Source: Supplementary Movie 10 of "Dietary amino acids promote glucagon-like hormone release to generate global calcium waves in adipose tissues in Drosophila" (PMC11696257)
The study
The authors image calcium activity in the fat body of Drosophila larvae and adults, and ask what starts intercellular calcium waves and how they spread. One possibility they test is that a signal is carried in the circulating hemolymph (insect blood).

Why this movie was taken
Hemolymph flow had to be measured in the animal. Fluorescent beads (5 µm, shown red) were injected from the tail of third-instar larvae or into the abdomen of adults under CO2 anaesthesia. The animals were then glued to a slide and filmed with a fluorescence stereo microscope. Genotype is not stated. Left pair: larva; right pair: adult; head up, tail down. In each pair the red image shows the beads, with some background glow, and the outline drawing shows the track of one traced bead, with colour coding its velocity. The two clocks run differently (last frame: larva 00:29:03, adult 00:03:29) and their units are not given. Scale bars are drawn without a printed length.

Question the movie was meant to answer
How do beads carried by the hemolymph move through the body, in which directions and how fast, in a larva and in an adult?

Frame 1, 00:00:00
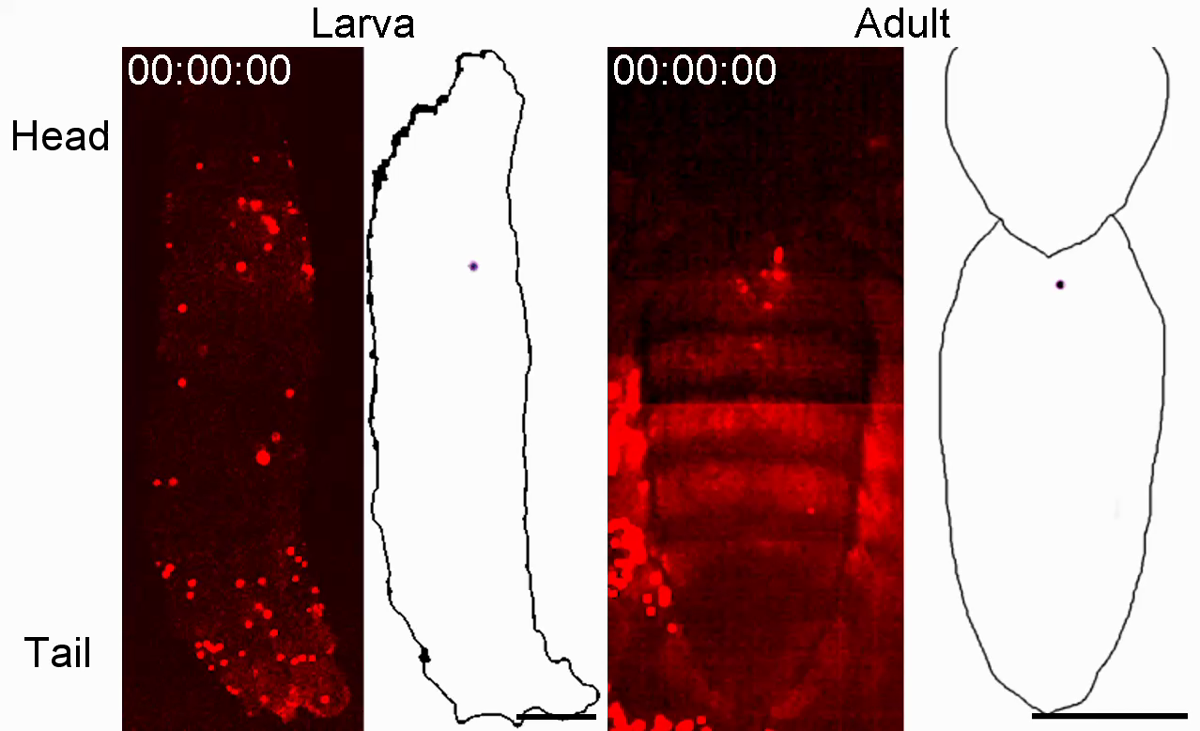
The system is an open circulation: hemolymph fills the body cavity and directly bathes the fat body, gut and muscles, with no capillaries between. From other work, the dorsal vessel, a muscular tube under the dorsal midline, takes in hemolymph through valved openings (ostia) and in larvae pumps it mainly toward the head, from where it returns tailward through the open cavity. Body-wall contractions also stir it. The adult heart can reverse its beat, and the narrow waist restricts exchange between thorax and abdomen. The beads, somewhat smaller than most hemocytes, serve as passive tracers, testing whether flow could carry a signal between fat body regions at a suitable speed and direction.

In the larva, beads injected at the tail are still densest there, yet others already lie along the trunk and cluster toward the head, so hemolymph, perhaps helped by injection pressure, has spread them through the cavity. In the adult, a small group sits near the midline at the front of the abdomen, probably in or near the heart's wide anterior chamber; the bright masses along the flank may be beads trapped or leaked outside. Each traced bead is only a starting point, in the anterior trunk of the larva and just behind the adult thorax, so neither direction nor speed is known yet.

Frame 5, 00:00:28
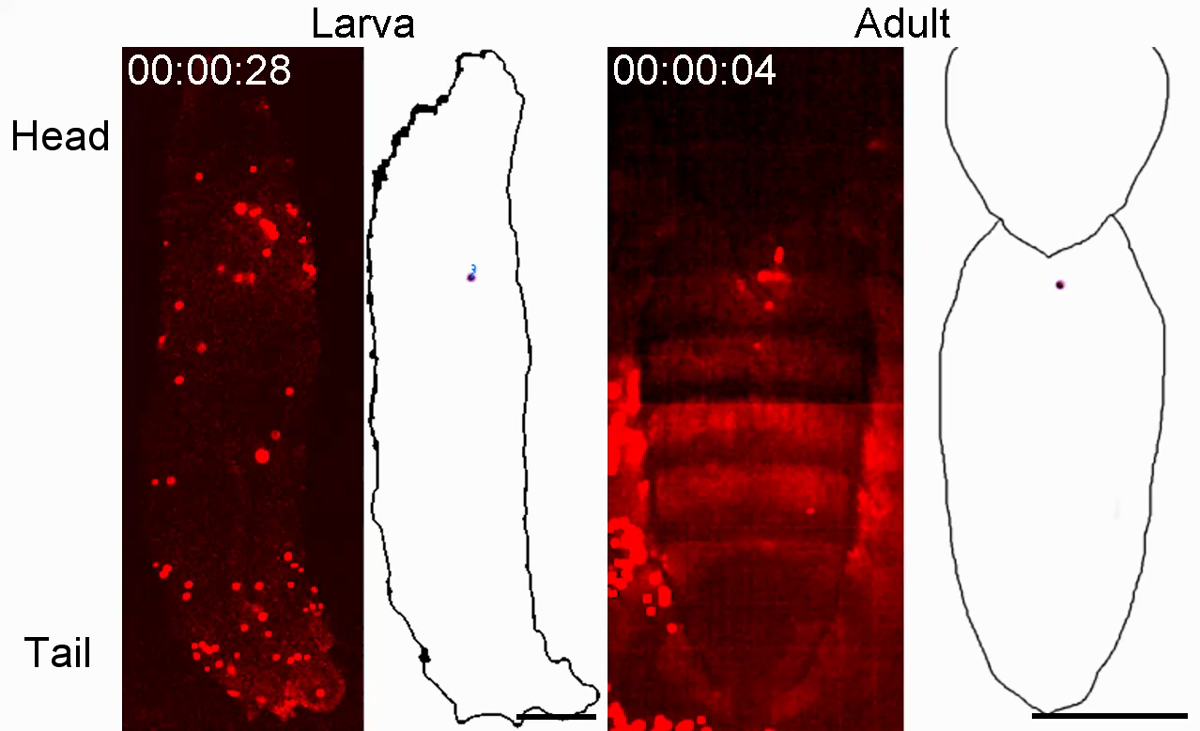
In the larva, the hemolymph is barely carrying beads at this point. The traced bead, in the anterior trunk, drifts tailward by under 2% of body length, along a slightly hooked path. That direction fits the return flow through the open cavity, but the body wall could also produce it: beads nearer the head shift tailward by similar or smaller amounts, while mid-trunk beads stay put or edge slightly headward, as if the front of the animal is shortening a little. The hooked path and a few beads appearing along the flank and beside the traced one suggest local stirring or movement into focus. Most tail beads hold their places, probably lodged against tissue, so injection pressure may explain more of their early spread than steady flow does.

In the adult, only 4 clock units pass. One bead in the anterior abdominal group seems to shift by about its own width, perhaps with a heartbeat, but the traced bead has no net displacement, so pumping direction remains unknown.

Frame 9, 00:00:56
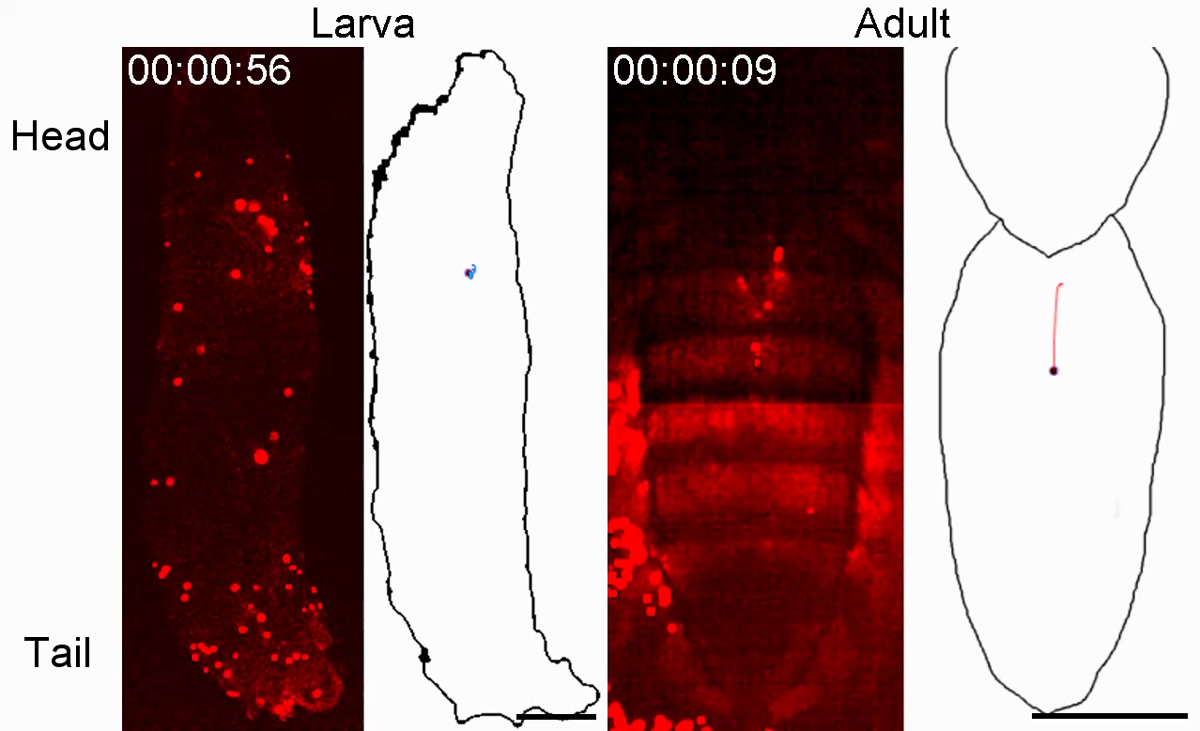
In the adult, hemolymph now carries the traced bead tailward, giving the first clear direction of flow. From just behind the waist, the bead follows a nearly straight midline path for almost a fifth of the abdomen's length in 5 clock units, creeping at first and then taking much longer steps. A second bead leaves the same anterior group and follows about a tenth of the abdomen behind. Both pass beads that stay put, so fluid is moving rather than the body wall; those neighbours are probably stuck to tissue. Two beads leaving almost together along one narrow path fit a heart beating in its tailward phase, better than a single bead coming free would, though flow in the space around the heart could look the same. No contraction is resolved, and CO2 can suppress the heartbeat, so pumping may have just resumed.

In the larva, the traced bead turns back slightly headward. Several beads nearer the head also shift headward while most tail beads hold still, weakening the earlier return-flow reading and favouring small body-wall movements. Its close neighbour is no longer visible, having perhaps moved deeper or away.

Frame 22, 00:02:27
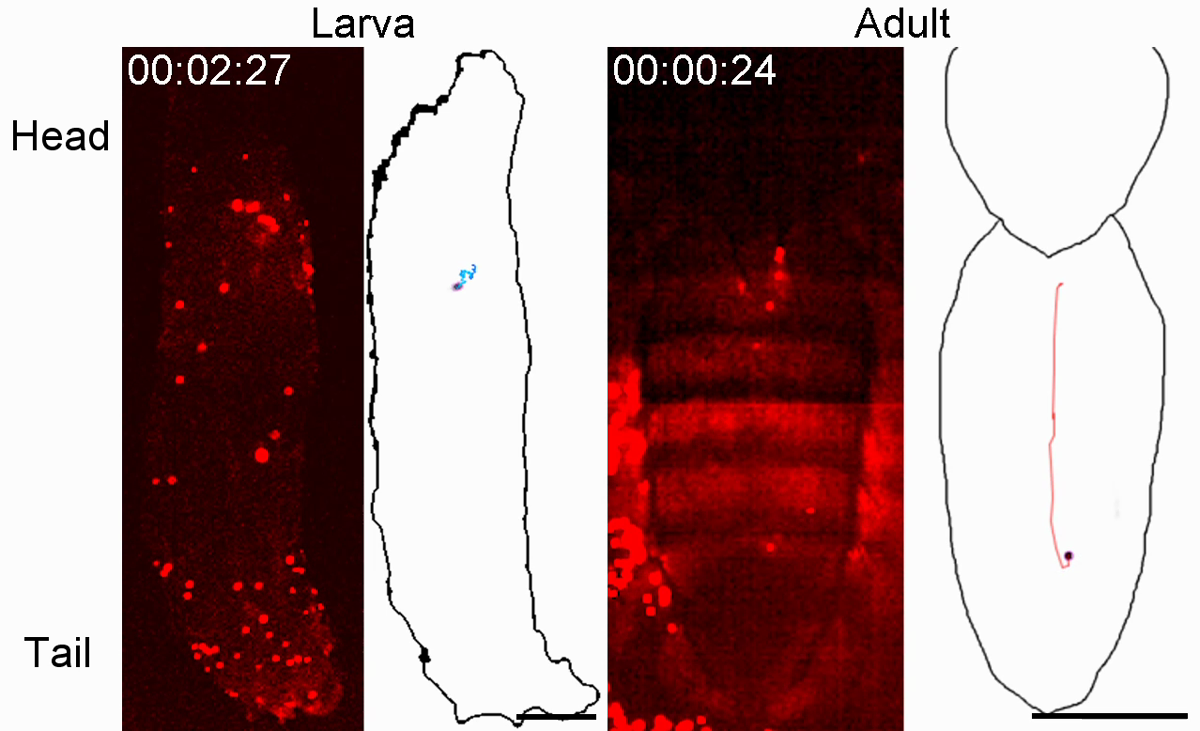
In the adult, tailward flow carries the traced bead the length of another two-fifths of the abdomen in about 10 clock units, close to the midline, but in two bursts. Between them, over roughly 00:00:10 to 00:00:15, it only creeps through mid-abdomen and once edges back. Its follower catches up and slows there too, so the lull probably lies in the stream, perhaps a pause in pumping or a narrowing. Adult fly hearts are divided into four sections by valves (PMC13156796), but none is visible here. The repeated surges fit a heart pumping tailward, though no beat is resolved.

About two-thirds of the way along the abdomen, both beads stop running and the traced bead hooks sideways and creeps slightly headward. It has probably left the heart for the open cavity; in mosquitoes, tailward pumping takes in hemolymph near the waist and empties it at the rear (PMC6121077). A reversing heartbeat or snagging could look the same.

In the larva, the traced bead lingers, then drifts tailward and sideways by about 3% of body length while trunk beads beside it hold still. This independent motion weakens my body-wall reading and favours slow, local hemolymph movement.

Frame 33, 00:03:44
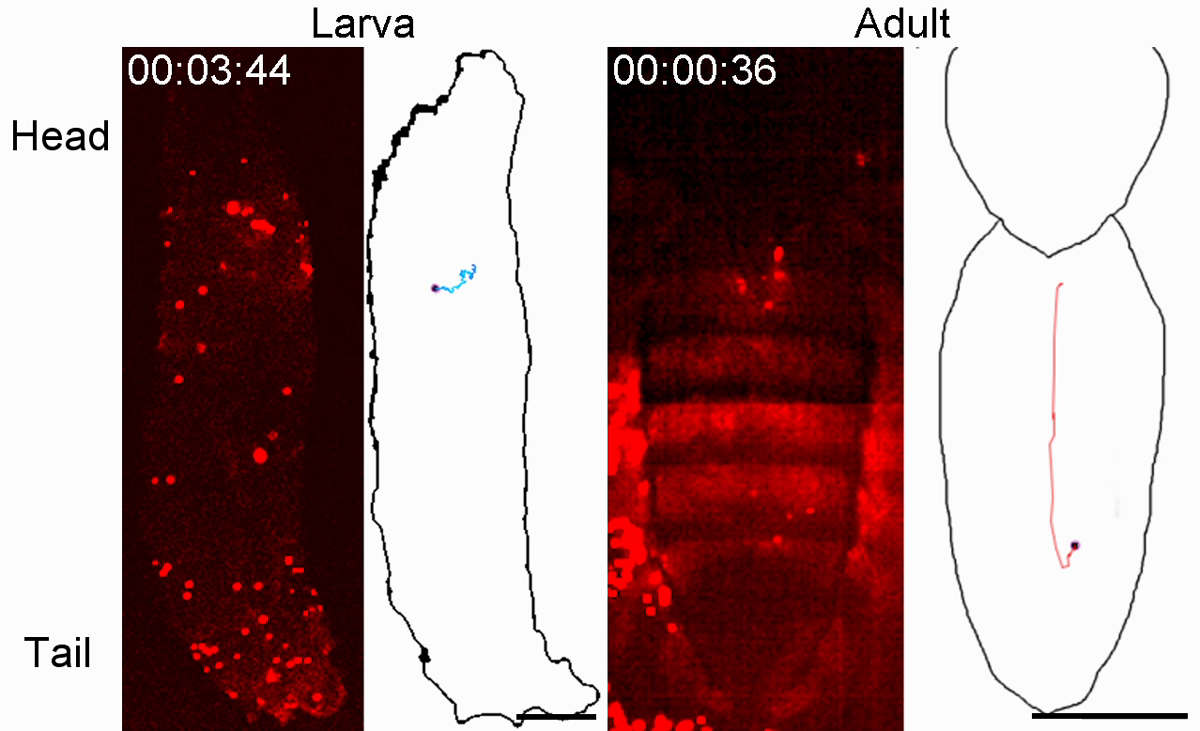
In the adult, the tailward midline stream is still running, because a third bead now takes the same route. It comes into view in the anterior abdominal group at about 00:00:25, waits there, and by about 00:00:36 has run nearly half the abdomen's length down the midline. The traced bead meanwhile seems to have entered slower hemolymph near the rear of the abdomen: it creeps headward and slightly to one side, covering only about 2–3% of the abdomen's length in 12 clock units. The bead that arrived with it lingers close by, and the two separate. With the stream still tailward, the traced bead's turn reflects local return flow or brief contact with tissue rather than heart reversal.

In the larva, slow local flow carries the traced bead sideways toward the flank, by about 3% of body length, mostly early in the interval. Trunk beads beside and behind it hold still, supporting hemolymph movement over body-wall displacement. With little net head–tail progress, the bead probably lies outside the dorsal vessel, in open cavity, perhaps stirred by muscle or gut movement.

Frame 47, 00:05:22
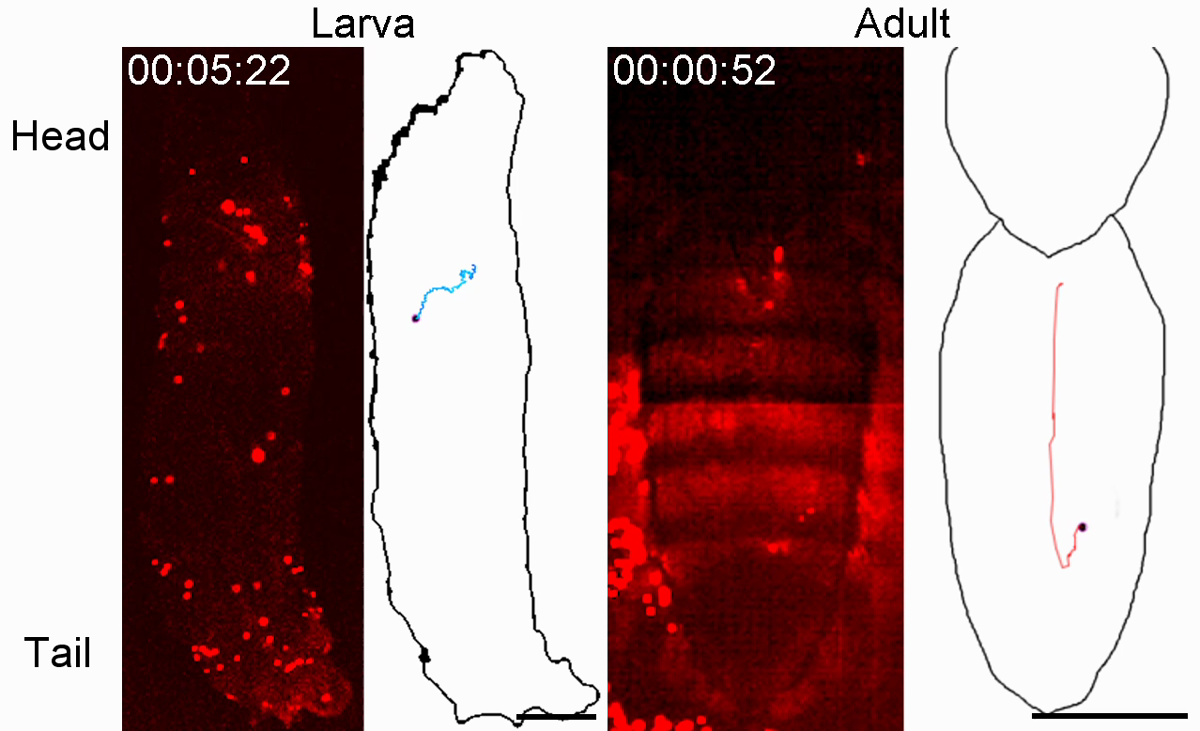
In the larva, slow hemolymph movement carries the traced bead past a neighbour that stays fixed, the clearest sign so far that fluid rather than body wall is moving. The bead pauses, veers toward the flank and tailward, slips close by the neighbour without sticking, then nearly stops. It covers about 5% of body length in 98 clock units, its longest tailward run yet. This fits return flow through open cavity, which I had come to doubt, though muscle or gut movement could also drive such a stop-start path. Another bead comes into view behind the anterior cluster, probably drifting into focus.

In the adult, the third bead finishes its tailward run at about 00:00:42, near where the first two stopped, and then also turns and creeps headward. The traced bead keeps creeping headward and away from the midline, about 4% of abdominal length in 16 units and over ten times slower than its tailward run. The same fast run and slow turn in more than one bead argue against chance snagging and favour return flow outside the heart over reversed pumping, since the third bead was still running tailward while the traced one crept headward.

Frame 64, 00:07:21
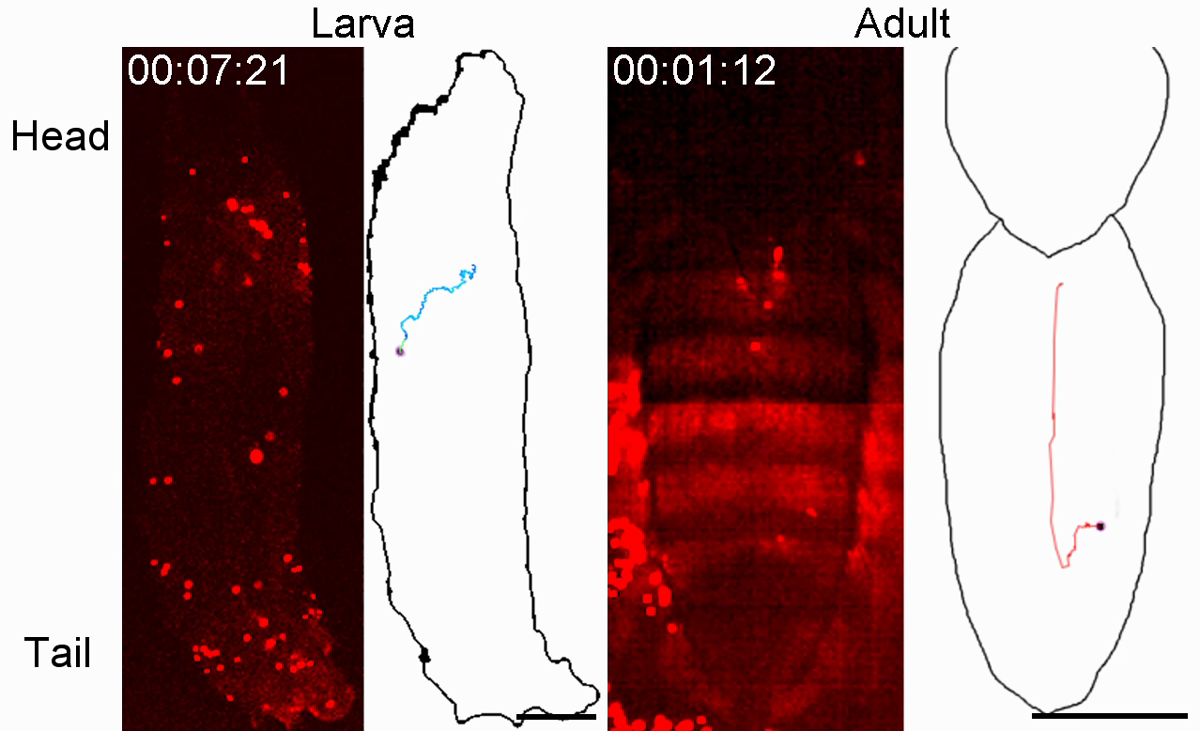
In the larva, hemolymph flow past the traced bead is plainly stop-and-go. The bead barely moves for about a third of the interval, then slides toward the flank and turns tailward along it, with its fastest step at the end, where the velocity coding changes. It covers about 5% of body length while the neighbours it left behind stay fixed, so this is fluid movement rather than body-wall shift. A second consecutive tailward run strengthens the case for return flow through the open cavity, probably in the space between body wall and internal organs. The pauses could come from intermittent muscle or gut movement, or from brief contact with tissue.

In the adult, the traced bead mostly pauses, then drifts sideways toward the flank by about 4% of abdominal length, with no headward gain. The third bead to have run down the midline creeps headward over the same period, by about 2% of abdominal length, staying nearer the midline. Slow outflow from the heart region therefore seems to spread both headward and sideways. A bead at the anterior midline brightens and dims without moving, so it is probably stuck and shifting in and out of focus, and no new bead is seen running down the midline.

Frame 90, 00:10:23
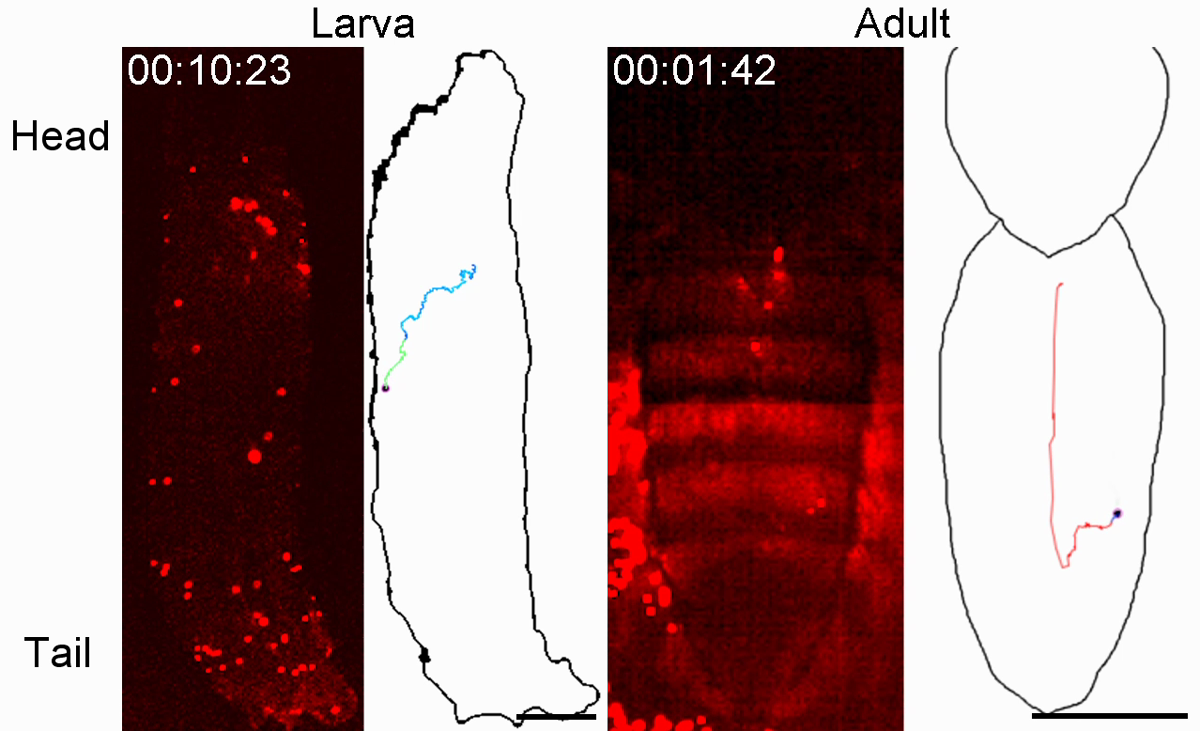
In the larva, hemolymph carries two beads in opposite directions at very different speeds. A bead leaves the tail group shortly after 00:08:10 and shoots headward through the trunk, covering about half of body length between 00:08:31 and 00:09:13. It pauses twice in the rear, then advances nearly a fifth of body length per 7-unit step, while fixed beads along its route hold still. Such a fast, nearly straight run is probably dorsal-vessel flow, which in larvae is known to be pumped headward (PMC13156796), although no vessel or beat is visible. The traced bead meanwhile creeps tailward along the flank, about 6% of body length in 182 units, slowing close to the body edge. Its third tailward run in a row fits return flow through the peripheral cavity.

In the adult, the traced bead drifts farther toward the flank, then slows and edges headward, about 4–5% of abdominal length in 30 units, as its velocity coding changes. It slips past a bead that has lain fixed there since the start, so again fluid moves and tissue does not. The third bead creeps headward near the midline and dims, perhaps moving deeper. The anterior abdominal beads stay put, consistent with being stuck, while one in the thorax fades in place.

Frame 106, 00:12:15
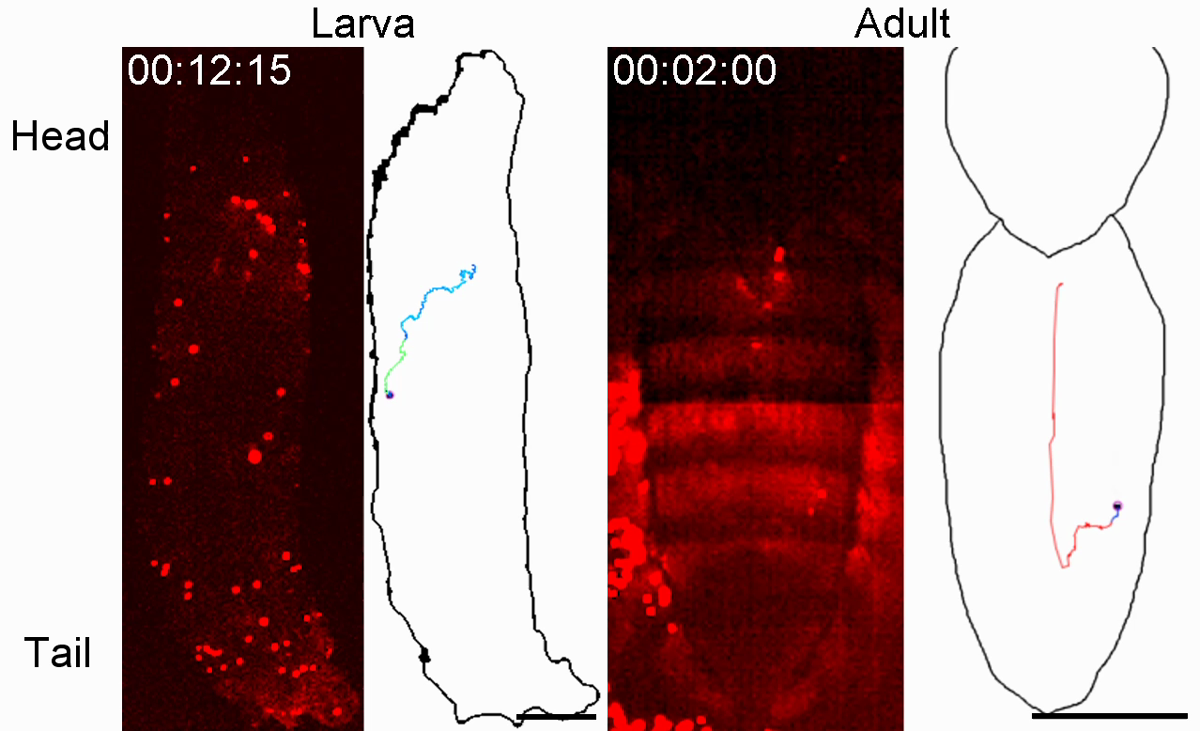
Flow around both traced beads has almost died away. In the larva, the traced bead comes nearly to rest beside the body edge, creeping tailward and slightly inward by only about 1% of body length in 112 clock units, several times slower than in its last run. It has probably entered near-still hemolymph along the body wall or is brushing tissue. The bead itself grows dimmer, so it may also be sliding deeper around the flank. Trunk and tail beads hold their places.

In the adult, the traced bead stops moving outward and creeps headward by about 2% of abdominal length in 18 units. The fixed bead it has just passed stays put, so body-wall movement is unlikely. A headward return flow outside the heart becomes more plausible, though very weak. The third bead, near the midline, has almost stopped and is fading, so the slow flow is uneven between the midline and flank. The thoracic bead, which I thought might be sinking, is faintly visible again, so its dimming was probably flicker or focus.

